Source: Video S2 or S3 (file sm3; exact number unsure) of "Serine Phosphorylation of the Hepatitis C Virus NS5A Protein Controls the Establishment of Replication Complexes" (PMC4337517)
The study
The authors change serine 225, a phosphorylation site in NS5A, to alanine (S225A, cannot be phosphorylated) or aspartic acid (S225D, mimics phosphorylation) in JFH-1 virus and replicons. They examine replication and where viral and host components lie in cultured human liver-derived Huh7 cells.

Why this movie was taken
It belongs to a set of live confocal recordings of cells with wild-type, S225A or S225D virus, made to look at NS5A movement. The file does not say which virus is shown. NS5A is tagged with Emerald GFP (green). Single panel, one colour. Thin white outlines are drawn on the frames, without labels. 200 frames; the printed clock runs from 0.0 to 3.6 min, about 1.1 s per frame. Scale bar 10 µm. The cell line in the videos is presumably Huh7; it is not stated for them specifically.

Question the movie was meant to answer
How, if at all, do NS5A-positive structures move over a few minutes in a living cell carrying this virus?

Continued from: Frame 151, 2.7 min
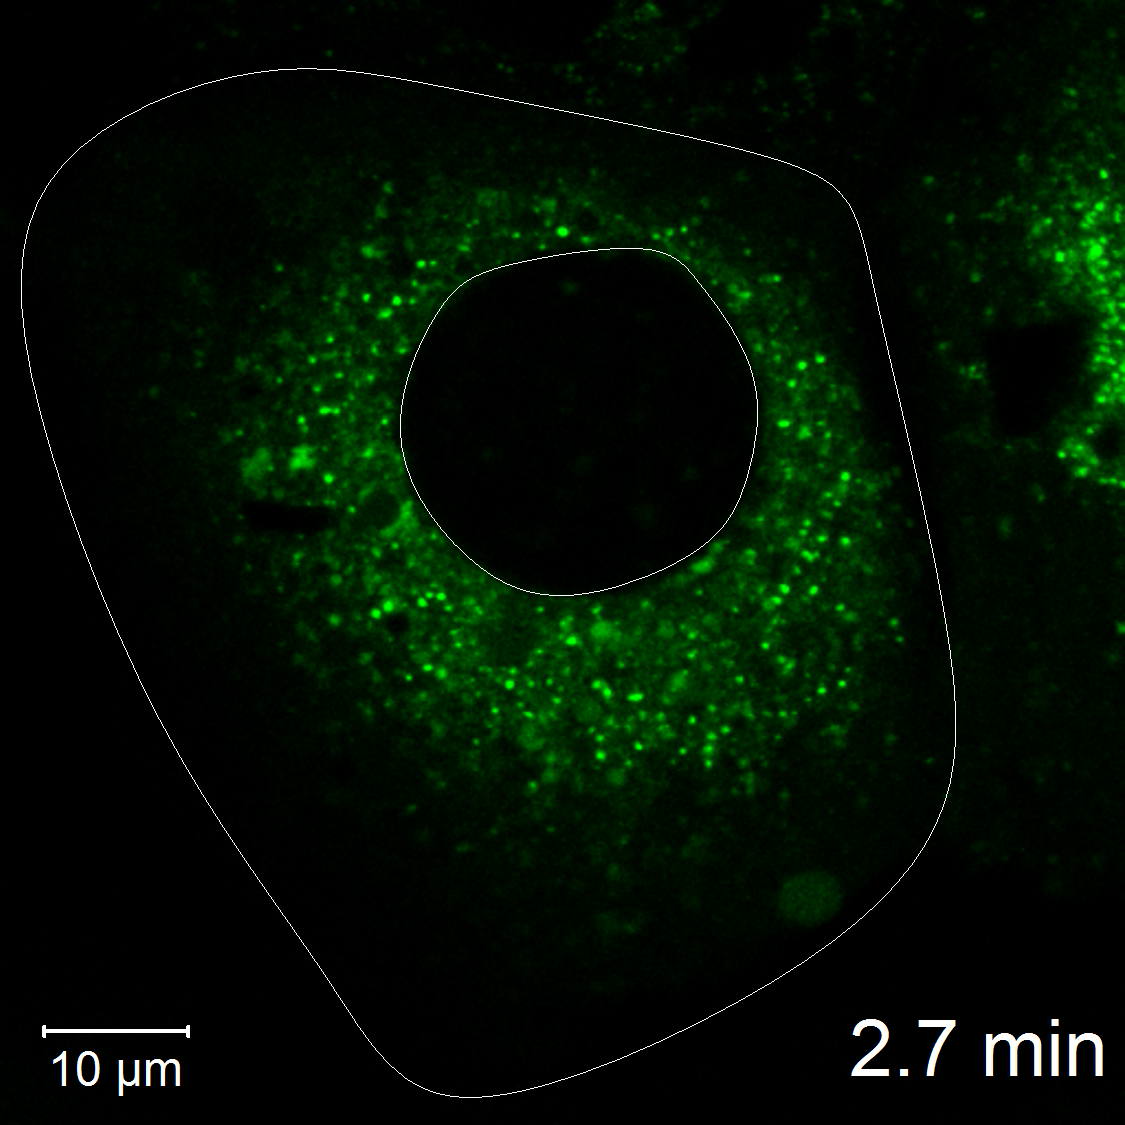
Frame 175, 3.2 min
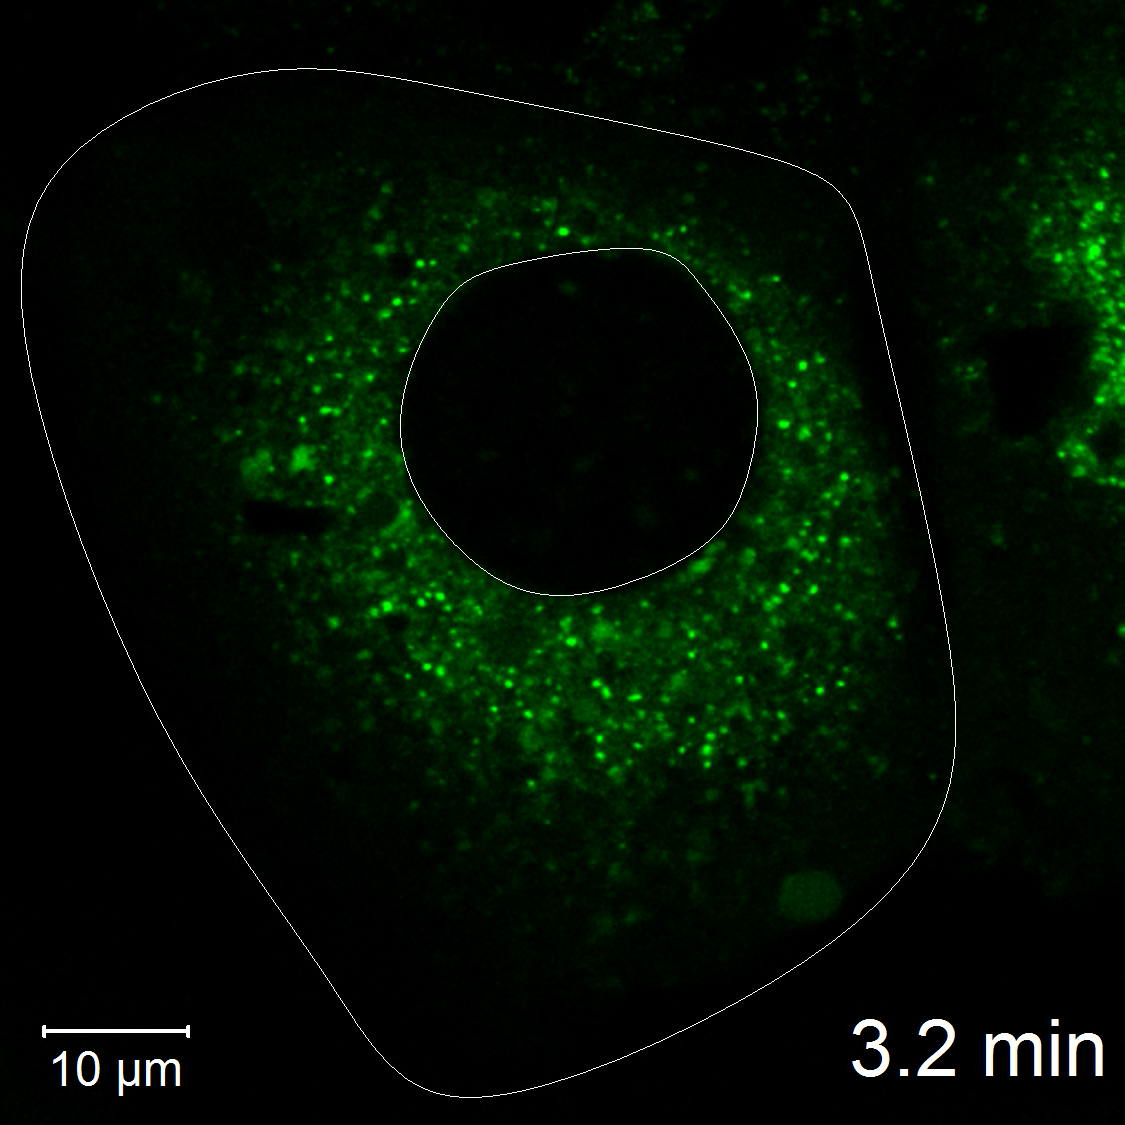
The cell still holds its perinuclear NS5A in place, extending confinement past three minutes. The flank clusters, the row of puncta below the nucleus and the curved rim beside it keep their spacing, again favouring tethering to ER-derived membranes or neighbouring organelles. The cluster just beneath the nucleus becomes dimmer and less compact; focus shift, bleaching or short-range exchange could explain this.

The travelling body at the fringe completes a round trip. It ends about 4 µm from its starting point, pauses there for roughly 10 s, then comes back 2.4 µm in 4–5 s and touches its former partner again by 3.2 min. Reversal at about the same speed, 0.5 µm per second, fits a cargo pulled alternately by opposing motors; elastic recoil of a membrane tether is another explanation. Below the nucleus, a fainter punctum moves about 1.4 µm toward the dense zone in some 7 s.

The isolated punctum near the cell margin, still until now, slides about 1 µm over this interval, far more slowly than the runs. In the neighbouring cell, the faint patch remains visible at its new site, shifting by under a micrometre, so its arrival was lasting.

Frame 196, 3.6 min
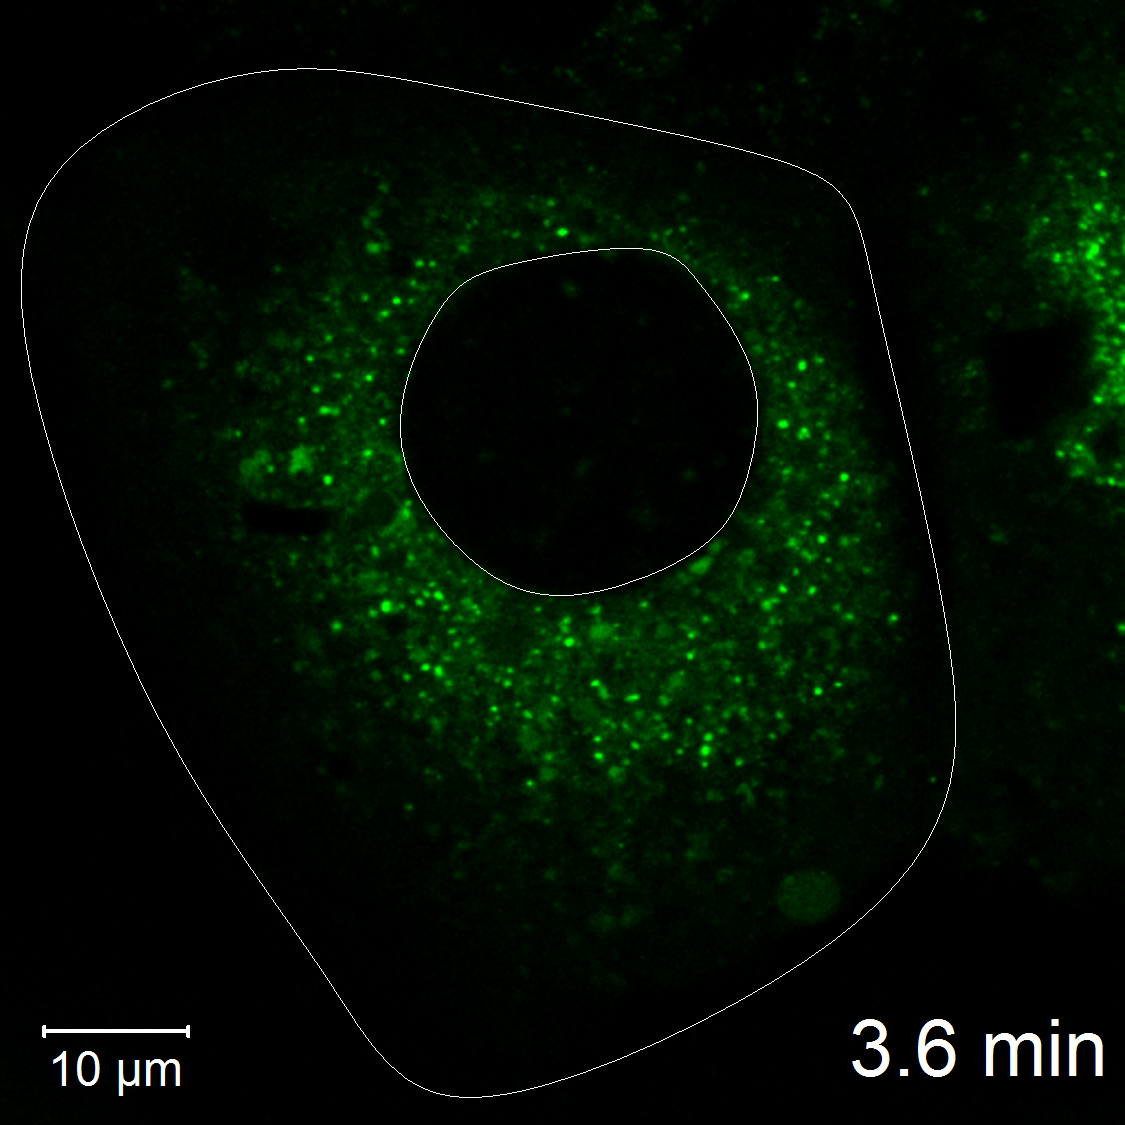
Nearly all the bright NS5A structures stay where they began, anchored around the nucleus. The paired clusters on the nucleus's flank, the cluster beneath it and most bright puncta stay within a few tenths of a micrometre of their sites in this interval. The isolated punctum near the cell margin shifts by about 0.3 µm more and stays in focus. Over 3.6 minutes the bright structures therefore behave as confined, probably by ER-derived membranes or contact with lipid droplets.

A small mobile minority persists at the fringe. The two reunited bodies sit side by side, then swing apart slightly at the end, and on the nucleus's flank a faint body moves nearly 2 µm in about 8 s until it touches another.

Puncta beside the nucleus dim in place, while faint bodies at the lower fringe and specks within the nuclear outline hold their brightness or become clearer. That suggests a small focal shift on top of bleaching, not transfer of NS5A. The specks are probably cytoplasmic membrane folded into the nucleus or lying above or below it, though nuclear signal cannot be excluded. Whether serine 225 affects movement needs comparison with the other viruses.

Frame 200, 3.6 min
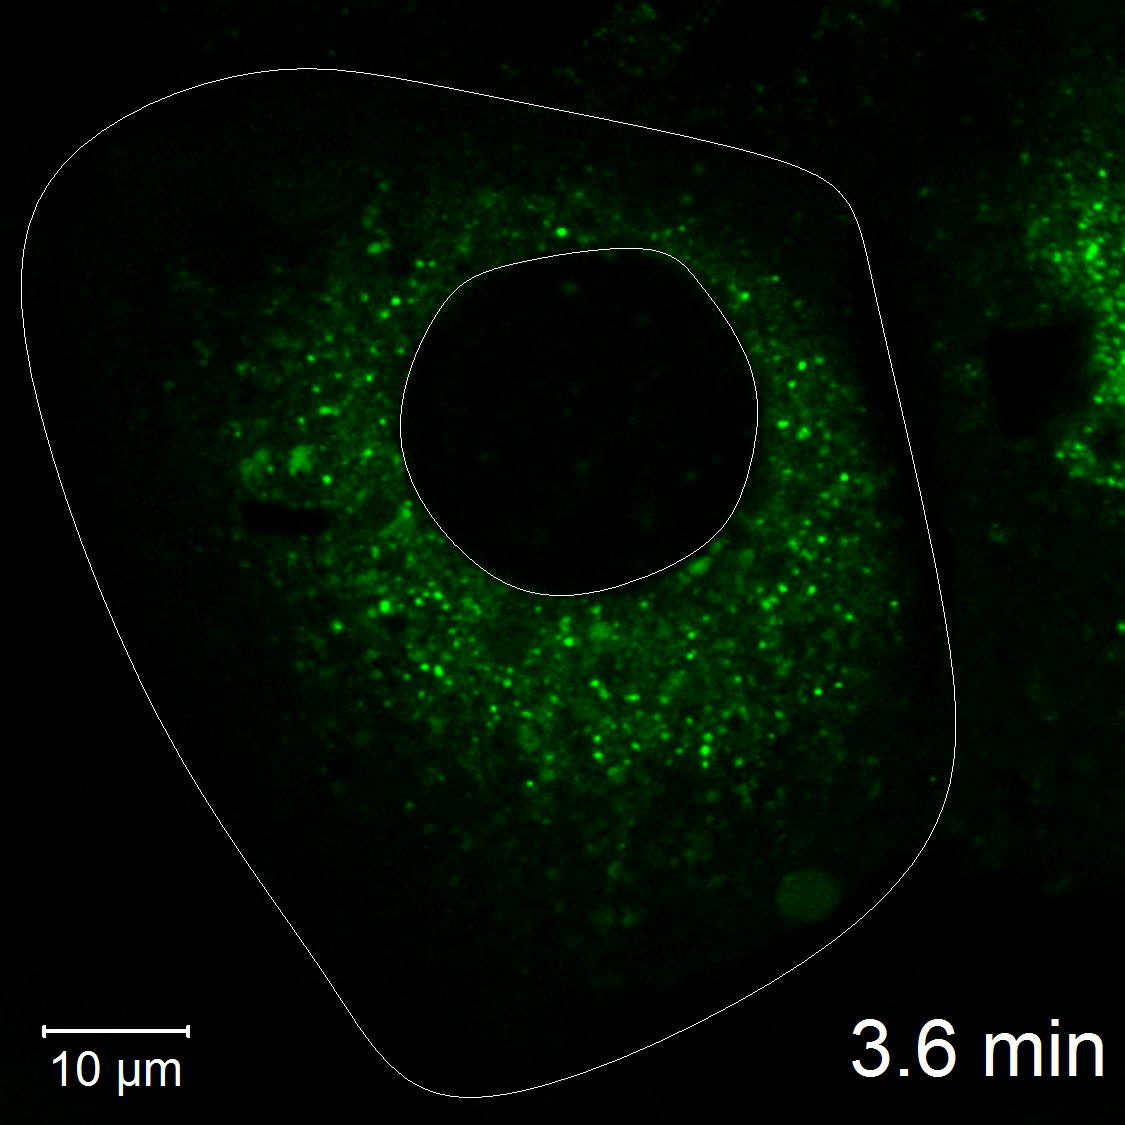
The bright NS5A structures stay tethered over these last 4 seconds or so, and nothing new happens. This short interval helps with the question of brief runs. A vesicle carried steadily by a microtubule motor would probably cover 2–4 µm in this time, yet the bright puncta below the nucleus and the clusters on its flank keep their positions, typically within 0.05 µm, with only slight flicker in brightness. For the bright structures, a run of that length is therefore excluded here. The faintest, crowded puncta still cannot be matched reliably from one moment to the next.

Toward the lower edge of the perinuclear zone, one dim body about 2 µm wide looks ring-like, with NS5A signal around a darker centre. This could be NS5A coating a lipid droplet or lining a vesicle, but no lipid or membrane marker is present to decide. The recording supports a largely confined NS5A population, with a small mobile minority at the fringe of the perinuclear zone, without identifying the virus.

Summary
Hepatitis C virus NS5A is, from other work, anchored to ER-derived membranes, where it organises RNA replication, and it also reaches lipid droplets, where assembly begins. In this cell, NS5A is already concentrated around the nucleus at 0.0 min, as hundreds of puncta and fewer larger clusters in a faint haze.

That pattern lasts through 3.6 min. Of about 260 puncta that could be followed almost throughout, half end within 0.2 µm of their start and nine in ten within 0.4 µm, and nearby NS5A-free gaps stay too. This fits tethering to ER-derived membranes or neighbouring organelles, though cytoskeletal caging remains possible.

The fringe differs. A few small NS5A bodies make runs of about 2–4 µm at 0.2–0.6 µm per second, then stop. Two bodies near the cell margin meet at 0.4 min, part at about 1.5 min, meet again near 1.9 min, and one makes a 4 µm round trip between about 2.6 and 3.2 min. Peripheral NS5A fades until about 2.3 min and then partly recovers while the perinuclear signal keeps falling, so focus drift and bleaching both contribute to brightness changes.

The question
NS5A is mostly static, with a small mobile minority. The clusters and bright puncta only jitter; roughly one tracked structure in fifty makes a directed move of more than about 1.2 µm in 8 s, and the clear cases lie mainly outside the dense perinuclear zone. Other work likewise describes static perinuclear foci and highly motile peripheral ones (PMC5795441), with large static and small dynamic structures (PMC7919264). Motors are the likely cause of the runs, but no microtubule marker or inhibitor tests this here. The faintest, crowded puncta remain hard to match, so the mobile share is approximate.

The set's two other recordings show the same mixture, and the share of structures moving more than a micrometre in about 20 s is similar, near 3%. Published S225A NS5A is more compactly perinuclear, with larger puncta (PMC11926191); this cell's many fine puncta ring the nucleus, but one cell cannot identify its virus. That needs many cells of each virus under matched conditions.

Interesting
First, the two fringe bodies touch, tumble, separate and rejoin, sometimes with a curved strand of NS5A reaching between them. They may be linked by a membrane tether or share an ER strand or microtubule. I am confident of the movements, not the cause; ER and microtubule markers, with nocodazole, would test it.

Second, some NS5A outlines dark centres: a curved rim beside the nucleus and a ring-like body about 2 µm wide below it. These could be lipid droplets or vesicles wrapped by NS5A-bearing membrane. Confidence is low to moderate; a live lipid dye, ER marker and correlative electron microscopy would help.

Third, a round, evenly dim body, about 4.5 by 3.5 µm, near the cell margin shifts by only 0.8 µm and dims by a quarter, much as perinuclear NS5A does. It lacks NS5A's punctate texture, so it may be a degradative compartment holding GFP, or autofluorescent. LAMP1 labelling, spectral imaging and untagged-virus controls would decide.

